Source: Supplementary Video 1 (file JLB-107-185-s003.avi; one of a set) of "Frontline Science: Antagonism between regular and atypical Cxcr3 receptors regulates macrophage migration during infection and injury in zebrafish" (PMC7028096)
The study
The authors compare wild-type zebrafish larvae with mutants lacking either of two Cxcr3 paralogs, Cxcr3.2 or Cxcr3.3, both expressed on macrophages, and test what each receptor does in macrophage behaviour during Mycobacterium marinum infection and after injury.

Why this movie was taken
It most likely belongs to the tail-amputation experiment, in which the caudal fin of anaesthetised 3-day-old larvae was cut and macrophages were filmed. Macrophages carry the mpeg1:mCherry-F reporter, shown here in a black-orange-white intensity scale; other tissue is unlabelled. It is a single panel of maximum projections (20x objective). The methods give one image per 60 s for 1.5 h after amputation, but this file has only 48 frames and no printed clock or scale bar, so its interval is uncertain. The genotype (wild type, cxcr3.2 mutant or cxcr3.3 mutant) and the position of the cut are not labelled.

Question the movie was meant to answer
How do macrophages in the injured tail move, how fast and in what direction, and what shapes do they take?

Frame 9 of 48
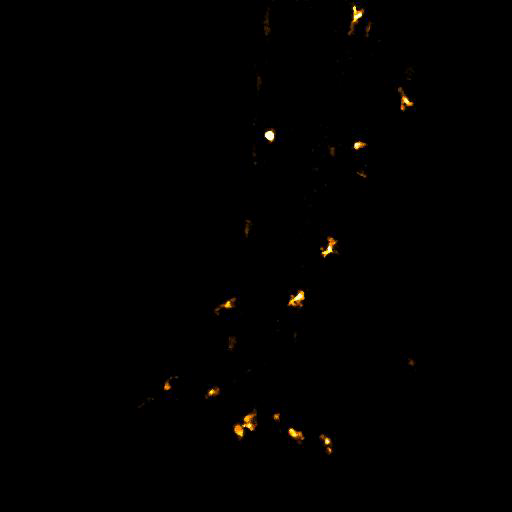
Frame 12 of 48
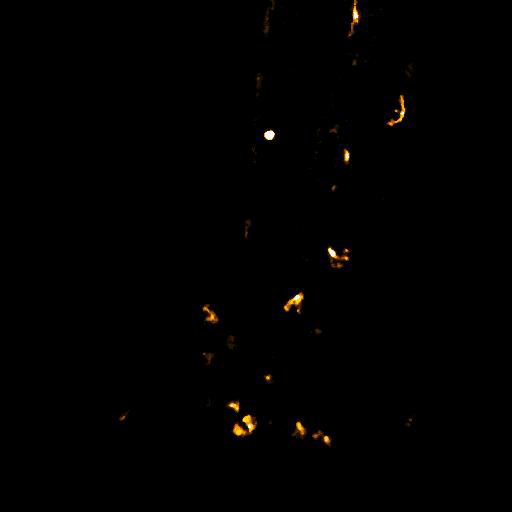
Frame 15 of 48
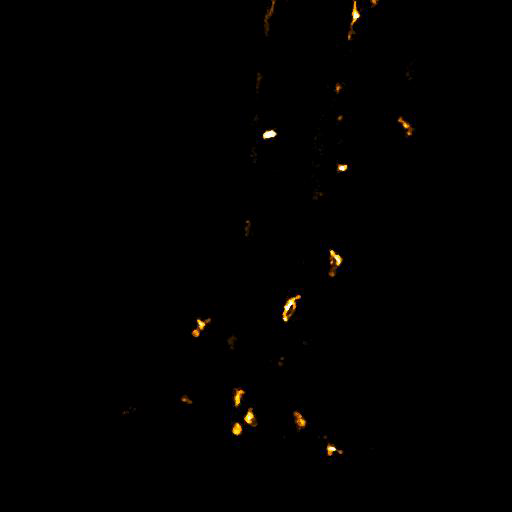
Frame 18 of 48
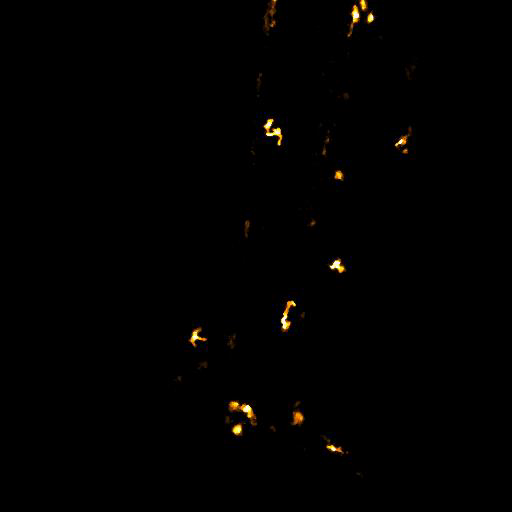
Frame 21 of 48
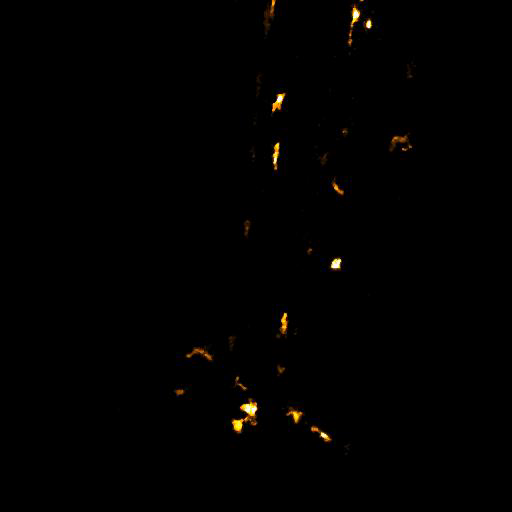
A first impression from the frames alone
Two differentiated macrophages probably divide away from the row within one short recording. Both cells stop, become smooth bright balls, lengthen and resolve into two motile bodies. The second pinches at its middle (30-31) before parting (33). The first lengthens crosswise (14), becomes an angular two-mass shape (17-19) and is two cells by 21. Two divisions among roughly 15-20 tracked macrophages is a lot for a film meant to measure recruitment. Both happen away from the row, so counts at a wound could mix recruitment with local proliferation. Whether injury or genotype drives this is unknown, and two events cannot give a rate.

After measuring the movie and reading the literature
Two macrophages divide in a cut zebrafish tail
In one film, probably of a cut fish tail, two branched macrophages (of about 14 visible at a time) each pull in their arms, become a still bright ball and split into two crawling cells, as dividing cells do; whether the cut caused this is untested.

Two macrophages in this film almost certainly divide; no nuclear label exists to prove it, and no uncut control exists to say why. The count is two full events in one of three movies.

The first cell lies along the tail's axial line. In frames 1-6 it is long and branched with one visible cell body. It draws in its arms at 7-8, is a smooth bright ball at 9-13 whose centre moves by a pixel or less, stretches crosswise at 14-15, shows two masses at 17-18, and is two bodies of near equal area at 19-20. Both crawl apart and are followed to the last frame. The second, mid-tail, is one branched cell from frame 1, a ball at 24-27, elongated at 28-29, waisted at 30-31 and two bodies at 33, both still present at the end by eye.

This is the order of mitosis and cytokinesis (established knowledge). The main rival is two stacked cells parting. It gains a little from event 1, whose brightness and area roughly double or more after the split; clipping of the ball and poor focus before it may explain that. Event 2 shows no such rise. In neither case is a second cell seen to arrive. The products go on crawling, which argues against death. No frames are repeated.

The other two films show no full division. A shape detector that finds both known events flags four compact cells there; three were inspected and none splits, one was not inspected. One touching pair in s001 may be sisters, but its origin is off film.

The reader's wider point is only partly supported. The source paper does not mention division in the passages searched, in Figs 5 and 7, or in the supplement. It counts macrophages within 500 microns of the cut as recruited and scores roundness in every frame; a dividing cell could enter these measures, though two would shift them little (inference). Division of larval zebrafish macrophages is already published: about 11% of unwounded control cells divided at 56-72 hpf (PMC7237208). Extrapolated, that predicts 0.08-0.16 events here and 0.26-0.52 over three films. Two is above that, which counts against mere background, but it was noticed after the fact in one animal of unknown genotype.

Verdict: real events, not found in the source paper as examined, ordinary in kind. What is new is only their occurrence in a probably cut tail. A wound or genotype effect is untested; I put it at about 6%.

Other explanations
1) Two cells already overlapping in the projection, then parting: about 5%. For: maximum projection, no nuclear label, event 1's brightness and area increase after the split. Against: one body is resolved before each ball, no second cell is seen to arrive, the shape sequence is ordered, and event 2's area and brightness stay level. 
2) Rounding from stress or death, then fragmentation: about 1-2%. Against: the products crawl and change shape, event 1's for 28 frames. 
3) Focus or display-scaling artefact: about 1%. For: the ball is display-clipped. Against: neighbours stay normal; clipping cannot produce a split. 
4) Injury-induced or genotype-induced proliferation as the cause: about 7%. For: two events exceed the extrapolated published rate. Against: n = 2 in one animal, selected after the fact, 0 full events in the other two movies, no uncut control, genotype unlabelled; cells entering mitosis so soon after a cut probably committed earlier (established knowledge).

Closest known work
NEAREST: PMC7237208 (opened): live imaging of mpeg1+ zebrafish macrophages with dividing cells shown and counted; about 11% of control macrophages dividing at 56-72 hpf, none in csf1r mutants. Same: organism, reporter promoter, division of embryonic macrophages, nearly the same age. Left as new: two such events in a (probably) cut tail at about 3 days, unremarked in the source paper. 
PMC9503817 (opened, passages): EdU used to ask whether responding cells proliferate at a larval brain injury; outcome not in the passage read. 
PMC6413720 (opened): 3-dpf tail amputation, photoconverted macrophages; BrdU for tissue, no macrophage division in passages returned. 
PMC12918973 (opened): fin EdU and pH3 raised at 72 h after wounding; not macrophage-specific in passages read. 
PMC7917198 (opened): tail-wound tracking that did not take mitosis into account. 
PMC7604347 (opened) and PMC4596833 (opened): no macrophage division in passages returned. 
PMC2535564 (search result only): division of macrophage-like cells with cargo.

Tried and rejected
Integrated brightness as a conservation test: uninformative because of clipping, and not conserved in event 1. Automated search for round bright balls: finds both events but also 4 other compact cells; 3 inspected by eye do not split, 1 was not inspected. Automatic tracking of event 2 daughters: failed by merging at frame 34; pictures used. Ball smaller than the branched cell as evidence: dropped for event 1, since thresholded pieces before it were 65-147 px. Assigning genotype by likeness to Fig 7C: not secure, dropped. Mitosis length as a clock: about 12 frames from retraction to separation in event 1 would be short at 60 s and more usual at about 2 min per frame; weak inference only.

